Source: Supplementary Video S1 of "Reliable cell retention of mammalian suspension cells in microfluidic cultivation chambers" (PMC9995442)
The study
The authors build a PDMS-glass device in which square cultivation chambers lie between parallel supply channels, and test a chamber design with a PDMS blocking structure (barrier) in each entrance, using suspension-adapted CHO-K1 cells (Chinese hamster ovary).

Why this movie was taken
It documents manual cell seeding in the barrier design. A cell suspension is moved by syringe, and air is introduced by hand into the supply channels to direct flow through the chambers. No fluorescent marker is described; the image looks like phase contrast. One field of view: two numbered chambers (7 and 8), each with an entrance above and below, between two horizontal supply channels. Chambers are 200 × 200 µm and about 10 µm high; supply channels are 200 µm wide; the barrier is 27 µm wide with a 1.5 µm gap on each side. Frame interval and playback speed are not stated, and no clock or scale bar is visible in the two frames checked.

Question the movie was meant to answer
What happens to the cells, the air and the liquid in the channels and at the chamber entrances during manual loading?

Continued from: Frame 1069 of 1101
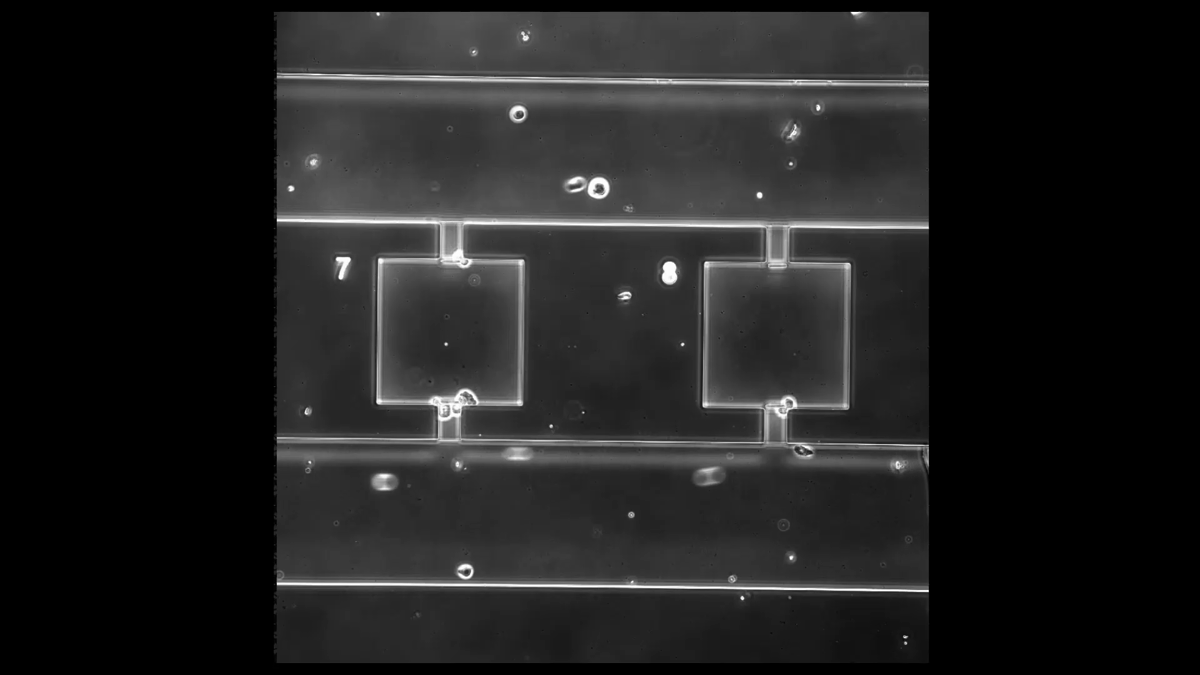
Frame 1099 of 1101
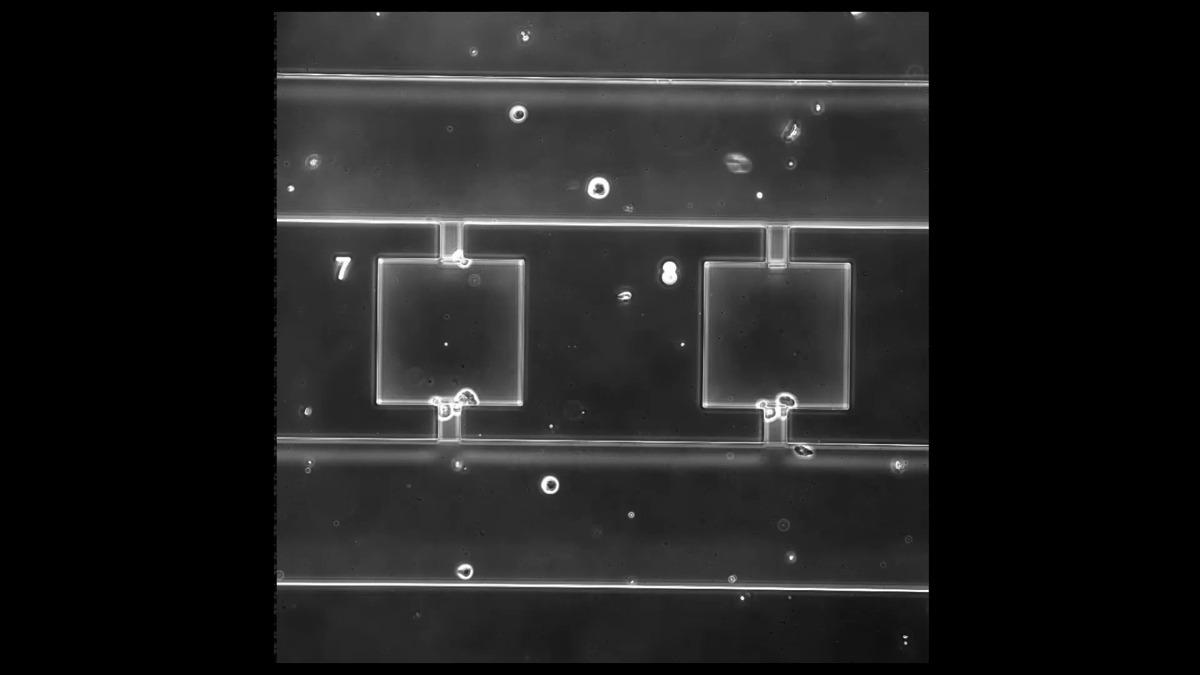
Medium draws more CHO cells into chamber 8's lower entrance, and the plug they form nearly stops the flow until one cell yields. The streaked cell turns into mouth 8 and lodges behind the upstream gap, where a small protrusion appears; lower-channel cells then slow sharply. The older cell at the downstream gap swells inward, its part in the entrance disappears, and it spreads as a broad, granular body against the inside of the barrier. A thin tail could remain, and the granularity could reflect strain or injury. With that gap freed, the lower-channel cells speed up again. A wall-hugging cell then turns into mouth 8, fills the vacated place, and the flow almost stops once more. This repeated match makes cell plugging the likeliest cause, although hand pressure is not recorded.

Upper-channel flow persists: a cell slips around the attached one and drifts away from the chamber side near exit 8, consistent with some outflow there. Chamber 7's cells hold their positions, including the one caught at its upper gap, and cells bypass its crowded mouth. Air has now left view. Neither chamber holds a clearly intact, free cell, so entry has not yet given secure seeding.

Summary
Suspended CHO cells go where medium takes them, so loading depends on a pressure difference across each chamber and on cells deforming at the barrier. Medium first carried cells past the entrances (frame 10). Air then swept the lower channel nearly clear of bulk medium (frames 13–19), while the chambers stayed liquid-filled, and probably left one cell lodged in entrance 8's mouth. Returning medium appeared by frame 265 and advanced in jumps, as its contact lines stuck, slipped and merged with residual liquid. After it rewet chamber 7's entrance, one CHO cell was captured by frame 433 and a second by 553. One squeezed into the chamber as a granular body between 769 and 865; a newcomer took its place and passed by 931, then lodged at the upper barrier. Rewetting opened chamber 8 at about frame 886 and pulled the lodged cell out of its mouth. By 1069, three cells had crossed chamber 8 and left into the upper channel. At frame 1099, cells crowd both lower barriers, with granular bodies just inside, and neither chamber holds a clearly intact, free cell.

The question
The movie answers this partly. It clearly shows air displacing medium (frames 13–19), and medium returning to cover entrance 7 (433) and entrance 8 (886). Air over a mouth coincided with no entry into a chamber; capture behind the barriers followed rewetting. Related work on CHO-K1 cells reports that controlled air bubbles improve seeding, but that residual air must be flushed out before cultivation (PMC8554123). Here air probably blocks an entrance locally while helping to create pressure differences, though pressure and hand movements are not recorded. The barriers delay cells, but some pass (865, 931, 1069), so they filter cells by deformability under pressure and do not retain them absolutely: loading flow that pushes a cell in can also push it out. Secure seeding, survival and retention after flow stops remain unanswered. The contribution of PDMS bending versus cell deformation also cannot be separated.

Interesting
Trapped cells work as valves. With both gaps of barrier 8 plugged, lower-channel cells nearly stopped; when one cell broke through, they sped up (942–1069, again by 1099). A free cell inside chamber 8 also halted and restarted in step. I am confident of the timing and fairly confident of the cause. Recording syringe pressure, with tracer beads, would test it.

In each chamber one cell held one gap for long while others passed the other gap: the downstream gap in chamber 7 (865, 931), the upstream gap in chamber 8 (1069). Flow direction therefore does not fix the route; a stiff or well-wedged cell probably diverts flow and followers. The pattern is clear but comes from few cells. Measuring cell and nuclear size would help.

Some cells changed appearance during squeezing. Those resting just inside both lower barriers became granular and dark (865, 1099), whereas one in chamber 7 kept a bright outline (942). Damage, blebbing or flattening could explain this. Calcein with propidium iodide and later division tracking would test it.

Attached cells differed in their response to air. One vanished as air passed (19). Another stayed in a liquid cap, but after rewetting only a small object remains (1099); it may have detached or lysed. The cell left in entrance 8's mouth emerged as a dark spindle (931), possibly injured. Timed air exposure with a viability dye would test this.

